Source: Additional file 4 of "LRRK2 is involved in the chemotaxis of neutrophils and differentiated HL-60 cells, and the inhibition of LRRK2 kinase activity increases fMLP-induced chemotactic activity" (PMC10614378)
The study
The authors test whether LRRK2 takes part in chemotaxis, using mouse neutrophils and human HL-60 cells differentiated with DMSO into neutrophil-like cells (dHL-60), in which doxycycline-induced shRNA lowers LRRK2.

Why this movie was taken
It belongs to the two-dimensional chemotaxis assays. dHL-60 cells on a coverslip are filmed in a Dunn chamber whose outer well contains 10 nM fMLP, a chemoattractant. The listed caption describes a western blot and does not fit. From the order of citation in the text these are probably cells expressing Lrrk2 shRNA 1; control (irrelevant) shRNA or Lrrk2 shRNA 2 cannot be excluded. Single panel, transmitted light, no fluorescent marker stated. Coloured dots and lines are software tracks of individual cells. By the methods, one image every 15 s for 30 min (120 frames). No clock, scale bar or label marks the fMLP side.

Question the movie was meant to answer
How do the tracked cells move in an fMLP gradient, in speed and direction?

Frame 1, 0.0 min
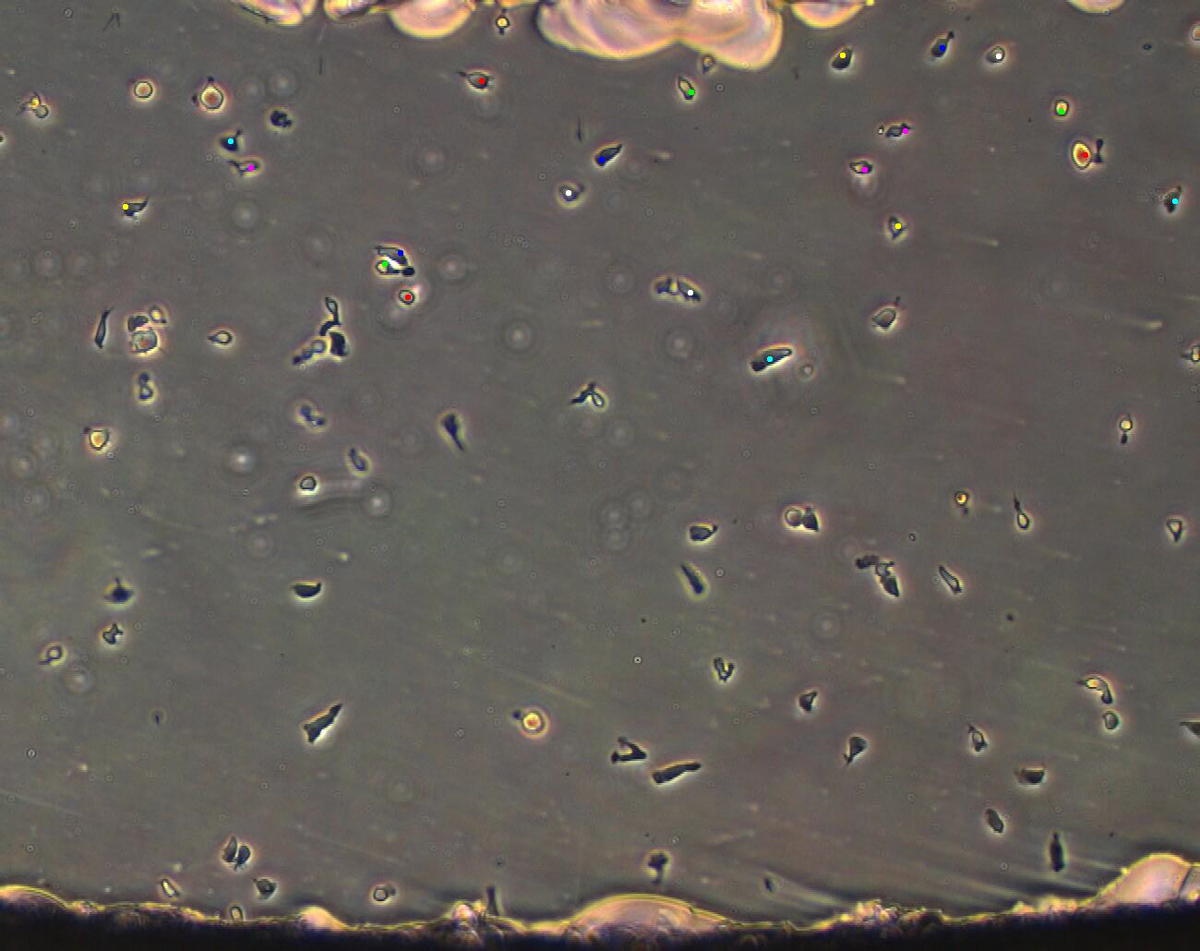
Neutrophil-like dHL-60 cells are crawling leukocytes that steer by comparing chemoattractant levels across their own length. From other work, fMLP binds formyl peptide receptors coupled to Gi; PI3K and Rac then drive Arp2/3-dependent actin growth at the front, while RhoA and myosin II contract the rear into a uropod. In the Dunn chamber, fMLP diffuses from the outer well across the bridge, giving the cells a gradient to read. The experiment asks whether cells probably depleted of LRRK2, a kinase known to phosphorylate several Rab GTPases, still move quickly and hold a direction.

The population is already mixed at the start. Many cells have attached and polarised: they lie dark and thin, drawn out or wedge-shaped, some with a narrow tail that is probably the uropod. Others stay round and bright, so they are thicker and less spread, and a few touch in small groups. The long axes point in various directions, with no obvious common alignment, and polarity alone does not prove gradient sensing, because uniform fMLP or adhesion can also polarise these cells. The tracked cells all start in the half of the bridge away from the dark, ragged border. They carry dots but no paths yet, so speed, direction and the fMLP side remain unknown.

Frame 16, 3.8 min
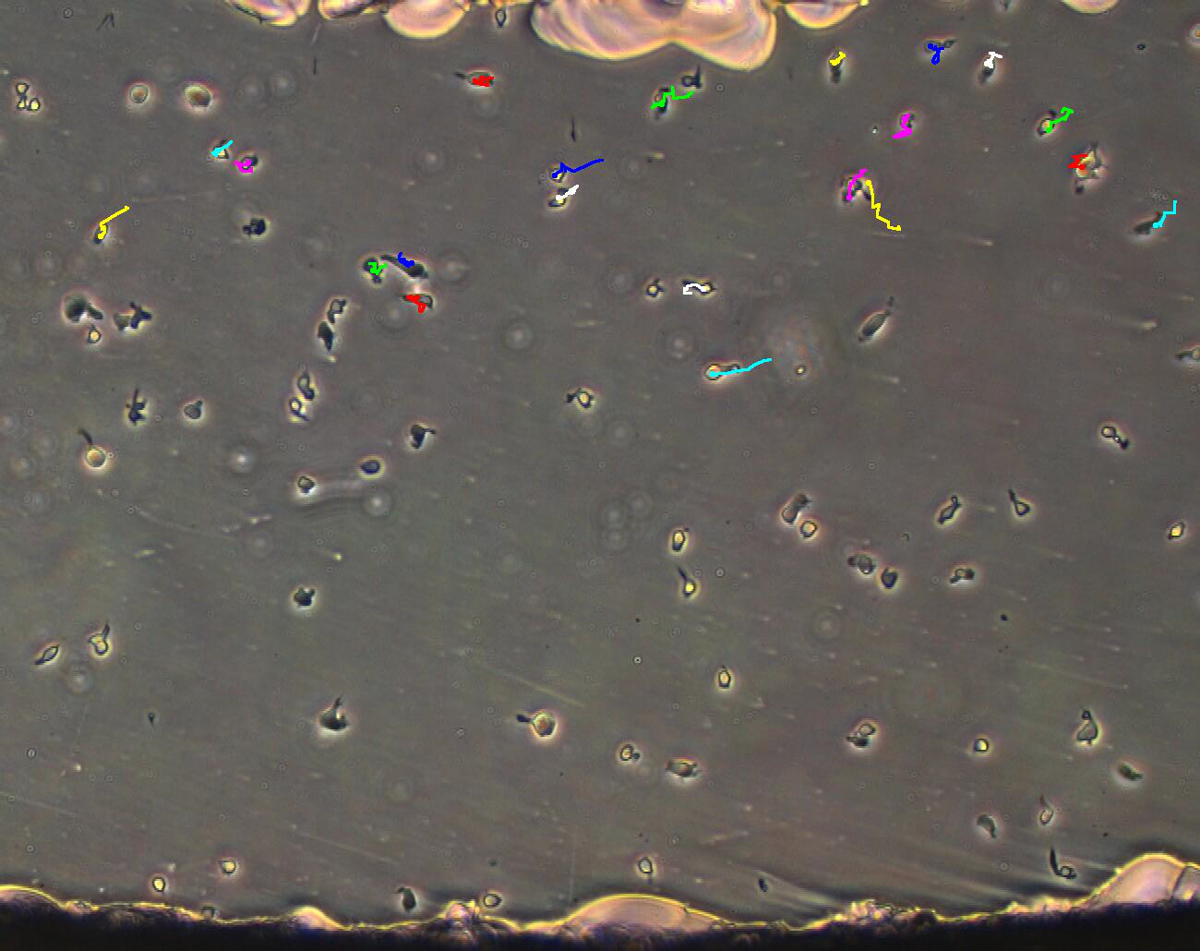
The tracked cells keep remodelling their fronts and rears, but in most of them this produces little net travel. The best migrator, an elongated cell near mid-bridge, advances steadily by slightly more than its own length, so its front and rear are probably well coupled. Others move in bursts: one near the side of the field travels early, then stalls from about 1.3 min. Several cells, including some beside neighbours, only shuffle around their starting points, perhaps because competing protrusions or poor rear release cancel each other.

Most cells that do travel go obliquely, to one side and toward the dark border, while one heads away from it. The sideways part is slightly exaggerated, because the whole field slips that way by about a sixth of a cell length, mainly in the first 1.3 min. Averaged over tracked and untracked cells, no clear sideways drift then remains, only a weak shift toward the border of about 0.06 cell length per minute. That is a first hint of bias across the bridge, too small to show chemotaxis.

Untracked cells also change: a contacting group separates, and some long cells shorten and round, so polarity is unstable. One dark, untracked cell shifts far within about a minute and then stops, too fast for crawling here; it was probably carried by fluid before settling.

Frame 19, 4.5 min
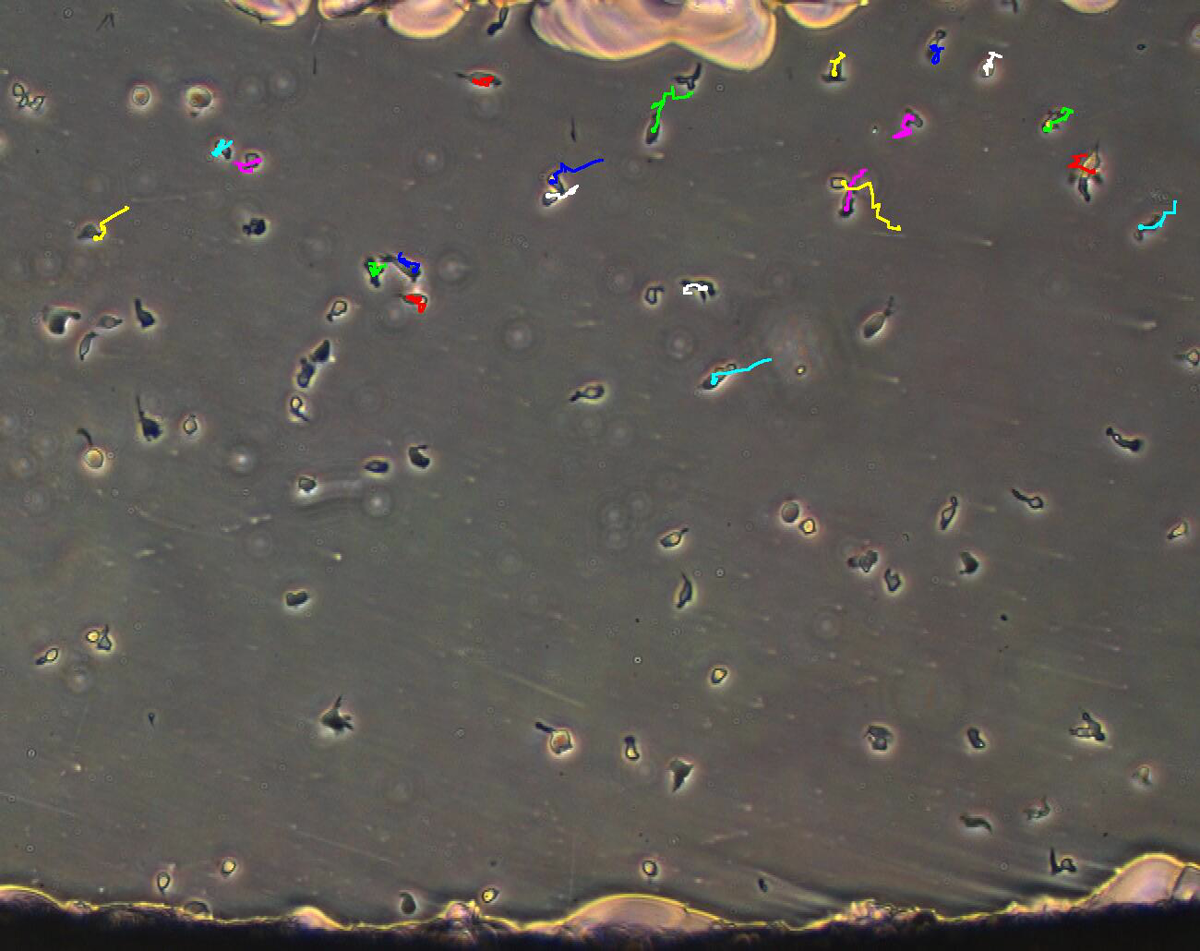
Individual cells are now alternating between stretching and travelling, and a few move across the bridge, but the population still shares no heading. The tracked cell just below the pale, rounded border gives the clearest run: it narrows, aligns its long axis across the bridge and moves toward the dark border. One of the two neighbouring tracked cells on the other side of the field also goes that way, while its partner slides sideways. The mid-bridge migrator nearly stops, yet it extends a dark, thin front obliquely toward the dark border, probably building a new leading edge before its body follows.

Among untracked cells, one bright cell near the dark border advances obliquely toward it and sideways, against the earlier common direction, with its narrow tail trailing. This supports reading that tail as a uropod. Nearby, a compact cell flattens and lengthens while a rod-shaped one rounds up, so polarity is gained and lost within 45 s, probably as the balance shifts between actin protrusion and myosin contraction. The few cross-bridge moves cannot yet identify the fMLP side.

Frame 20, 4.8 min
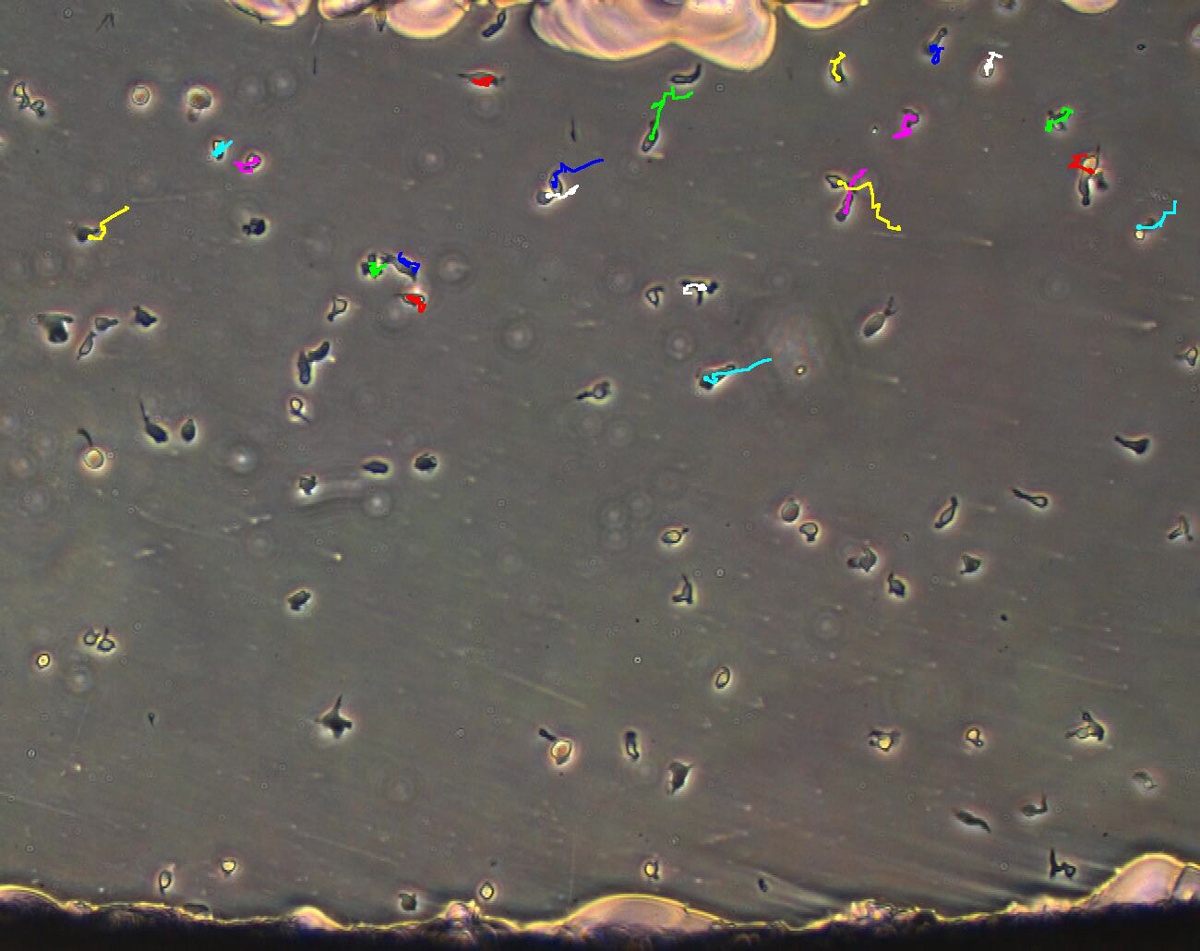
Over these 15 s the cells mostly rebuild their shape rather than travel, so protrusion and contraction are turning over faster than they produce net movement. In the half nearer the dark border, one untracked cell goes from a spindle to a forked shape: two short projections diverge at one end while a thin tail remains at the other. This supports the earlier idea of competing fronts, probably two actin-rich protrusions that have not yet been resolved into one.

Nearby, a dark rod-shaped cell becomes compact and bright, and a spread cell gathers into a thick, bright centre, probably through actomyosin contraction with partial loss of adhesion. Conversely, a compact bright cell beside a round one pushes out a short dark foot.

The cell below the pale border continues toward the dark border, now slightly shorter. The mid-bridge migrator advances only slightly, so its body has not clearly followed the new front. There is still no common heading.

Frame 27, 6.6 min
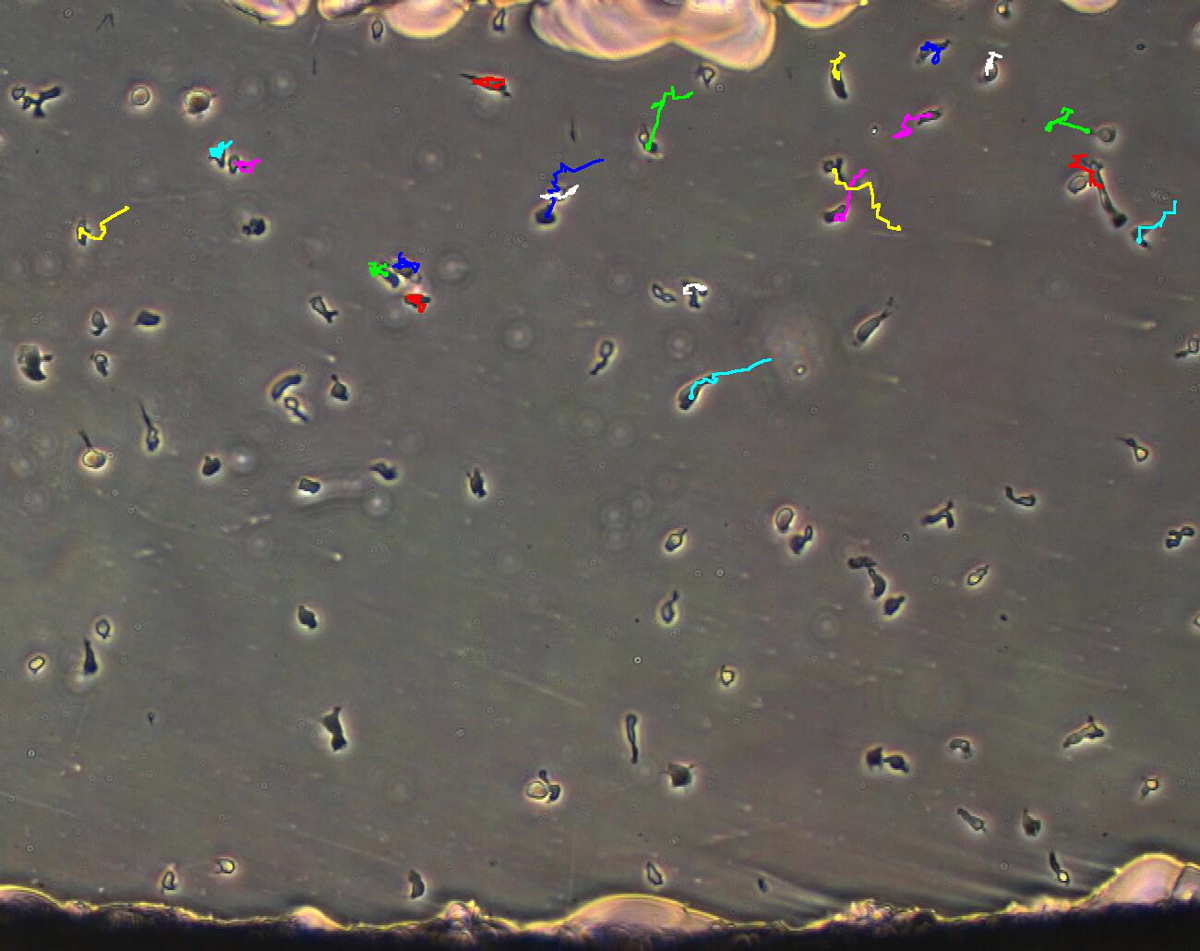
The cells now turn more of their protrusion into travel, and several movers go across the bridge toward the dark border. The mid-bridge migrator bends obliquely that way and its body follows, which supports the earlier guess that its dark projection was a new leading edge. One of the two neighbouring tracked cells also advances a little, leaving its partner behind. In the tracked cluster at the side, two dark-tipped branches grow toward the border from one shared apex that barely moves; by the end one is a long strand with a dark end, the other an oval lobe. Two rival actin fronts in one cell would do this, but so would two linked cells pulling apart.

A star-shaped untracked cell loses its side projections and elongates across the bridge, as if one polarity axis wins. A bilobed bright body resolves into two dark cells, more likely separating neighbours than division.

The bias is suggestive, not proof of chemotaxis: the cell below the pale border shortens and stalls, one untracked cell crawls steadily sideways, and another moves away from the dark border.

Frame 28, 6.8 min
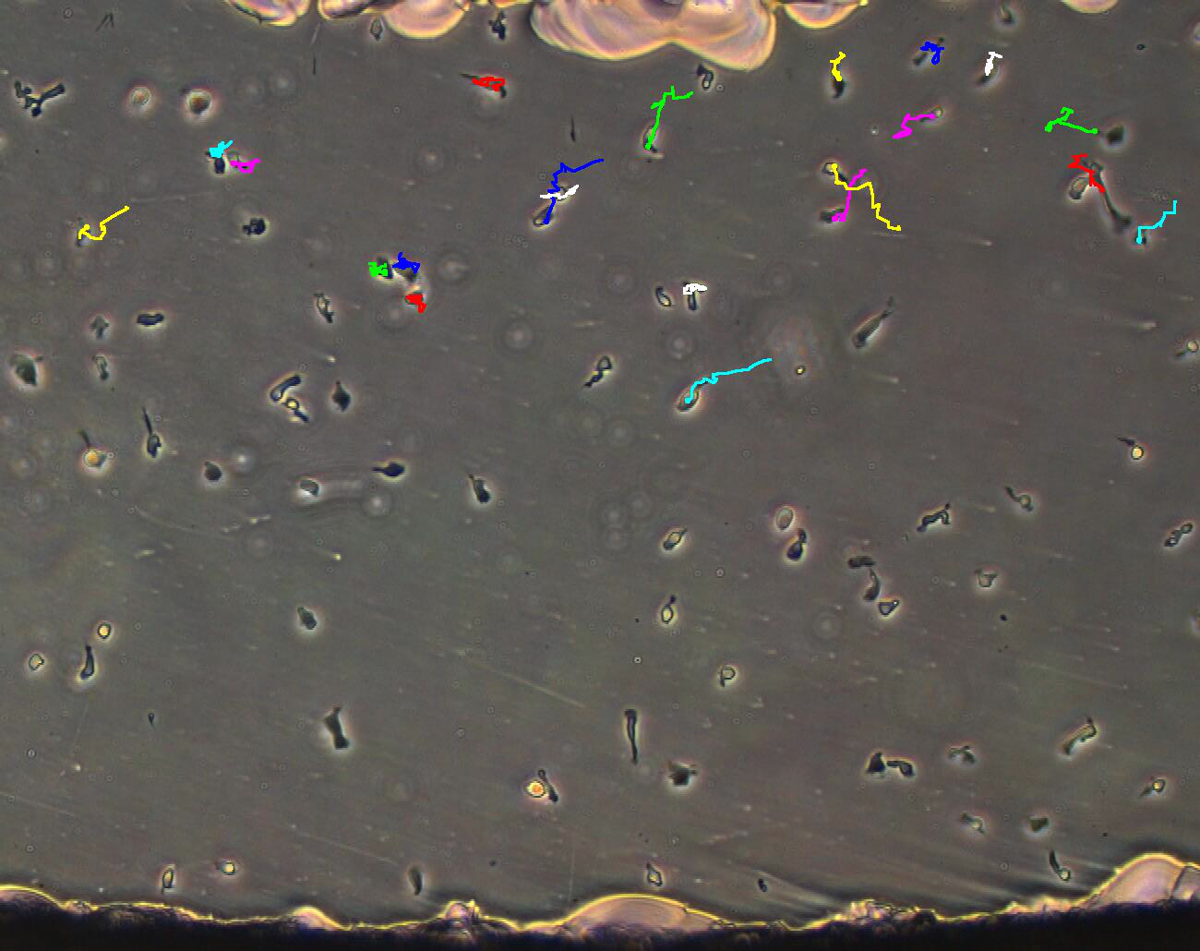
The cells spend these 15 s mostly reshaping. The push toward the dark border pauses in most tracked cells, although tracked and untracked cells taken together still inch that way. The mid-bridge migrator gains almost no ground: its long body gathers into a short, brighter oval, so its rear has probably been drawn in by myosin contraction after the front advanced.

In the side cluster, the long strand stays stretched and the oval lobe stays joined at the same apex, as expected if the two branches pull against each other. A nearby tracked cell goes from pale to flat and dark and edges sideways, probably as adhesion and spreading increase.

Among untracked cells, one just beyond the mid-bridge migrator moves obliquely toward the dark border with its thin, dark projection leading and its thicker body following. A narrow end is therefore not always a uropod; direction of travel has to decide. A forked cell becomes a single bent body, while a nearby spindle shortens into a compact, pronged one, so polarity is gained and lost at once. This interval adds little to the case for chemotaxis.

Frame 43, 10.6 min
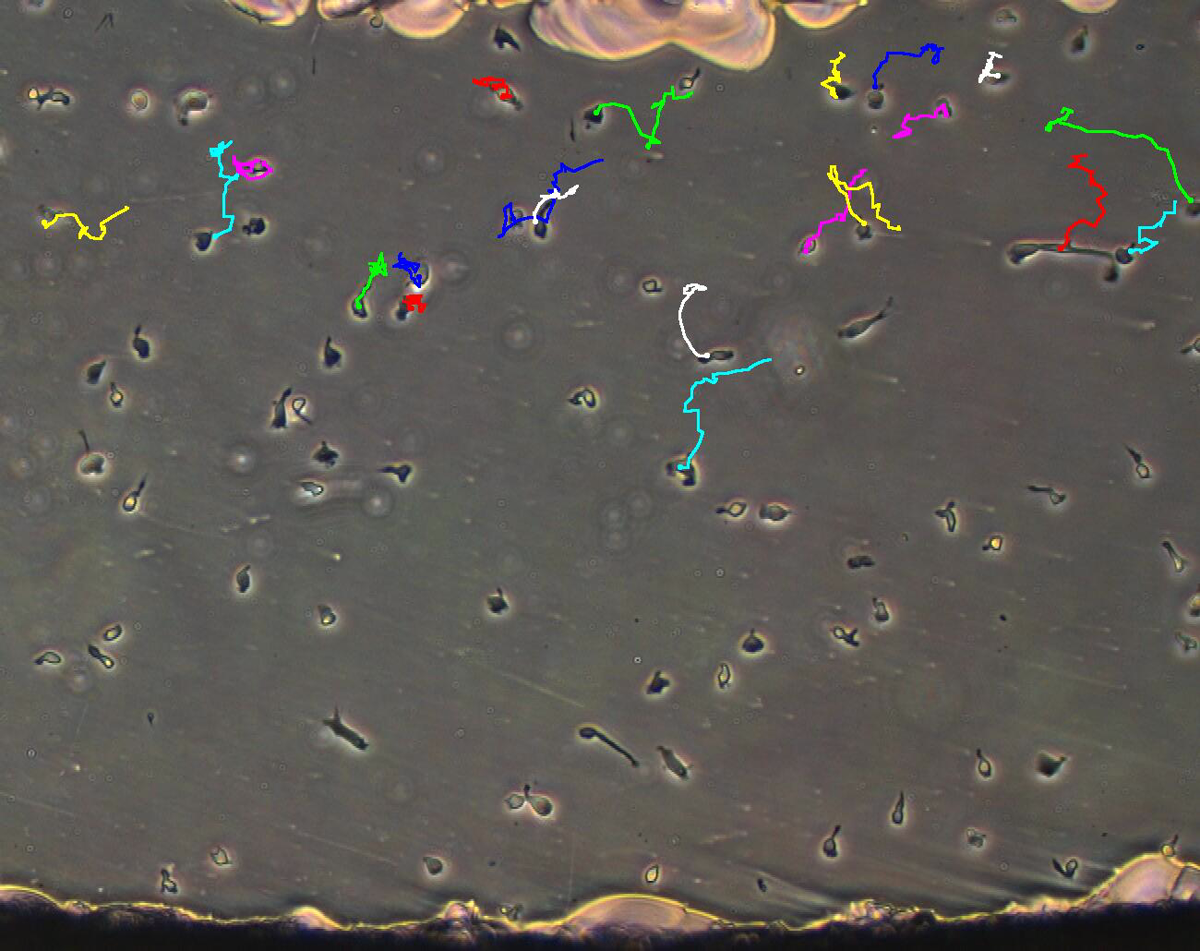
More cells now turn protrusion into sustained travel, and most tracked movers head across the bridge toward the dark border. The mid-bridge migrator pauses, then runs that way from about 8 min. A cell behind it, nearly stationary earlier, elongates and follows before turning sideways. Two cells from the left-hand tracked groups also leave in that direction, the right-hand partner that had slid sideways turns and does the same, and an untracked cell crawls that way steadily. Their separate starts and individual paths favour crawling over fluid drift. Averaged over all cells, the shift toward the border rises to about 0.15 cell length per minute. This strengthens the case for chemotaxis, with fMLP probably higher toward the dark border, perhaps because the gradient is still steepening.

Exceptions remain: the cell below the pale border turns back obliquely away, one mid-field cell loops, and an untracked cell retreats sideways.

In the side cluster, the two branches swing into one line by about 8.6 min, leaving their old apex as a small stub on its side. The oval lobe becomes the strand's broad end and leads sideways, while the dark end bends toward the border. Two fronts pulling against each other, in one cell or in two linked cells, explain this stretch.

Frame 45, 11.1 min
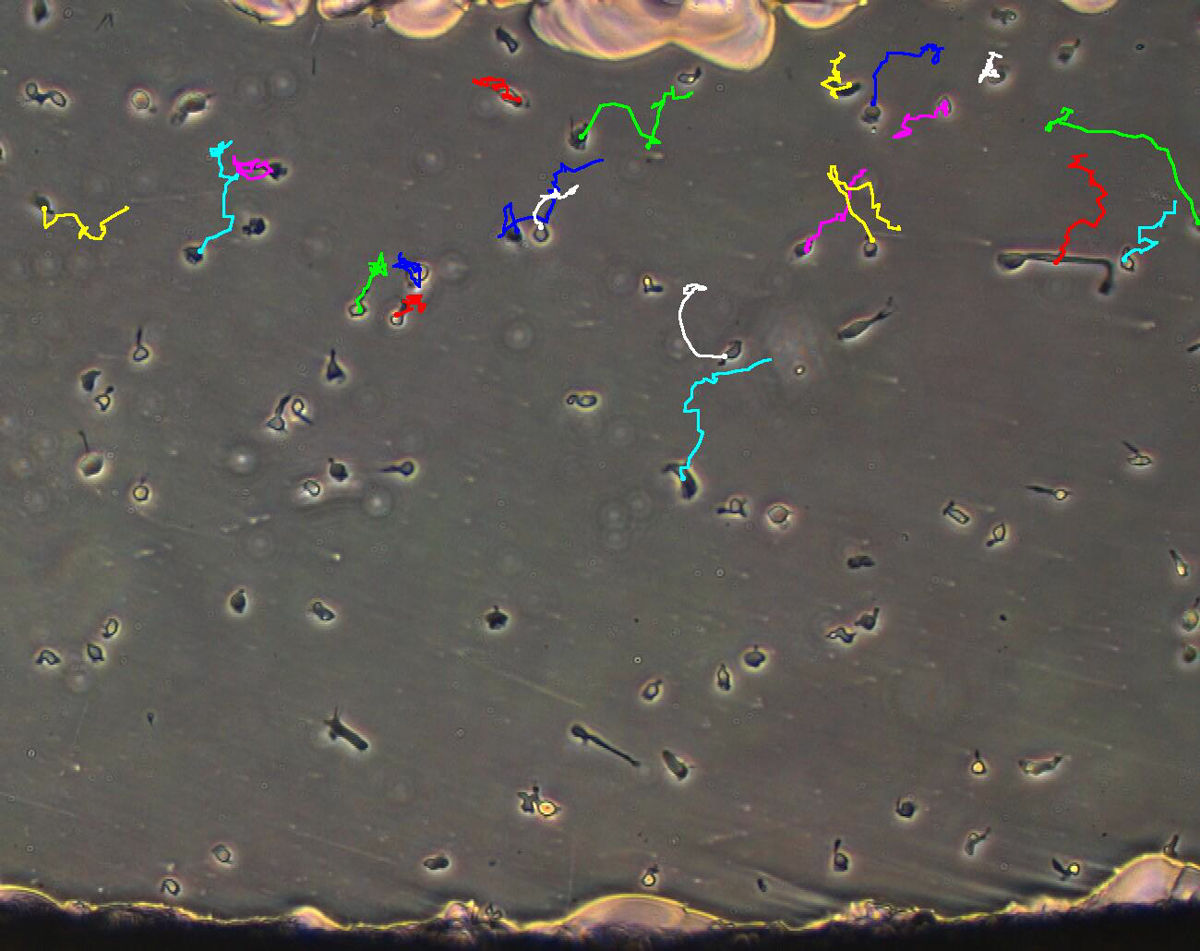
Several tracked cells move toward the dark border in these 30 s, extending the bias seen by 10.6 min. The mid-bridge migrator advances and lengthens again, and the cell below the pale border, which had turned away, swings back toward it. Such a correction fits continued gradient reading, but could also be random turning. Exceptions persist: one cell at the side moves directly away, the looping cell edges sideways, and the mid-bridge follower continues sideways.

In the side cluster, the strand's broad end creeps on sideways while its dark, hooked end reaches slightly further toward the border. The tracked neighbour beside the hook separates and becomes compact and bright, yet the hook remains, so that neighbour was not holding it. The bend probably marks an adhesion to the coverslip behind a second advancing front.

Several untracked cells round up around a bright body but keep a thin tail, probably because actomyosin contracts the body before the tail lets go.

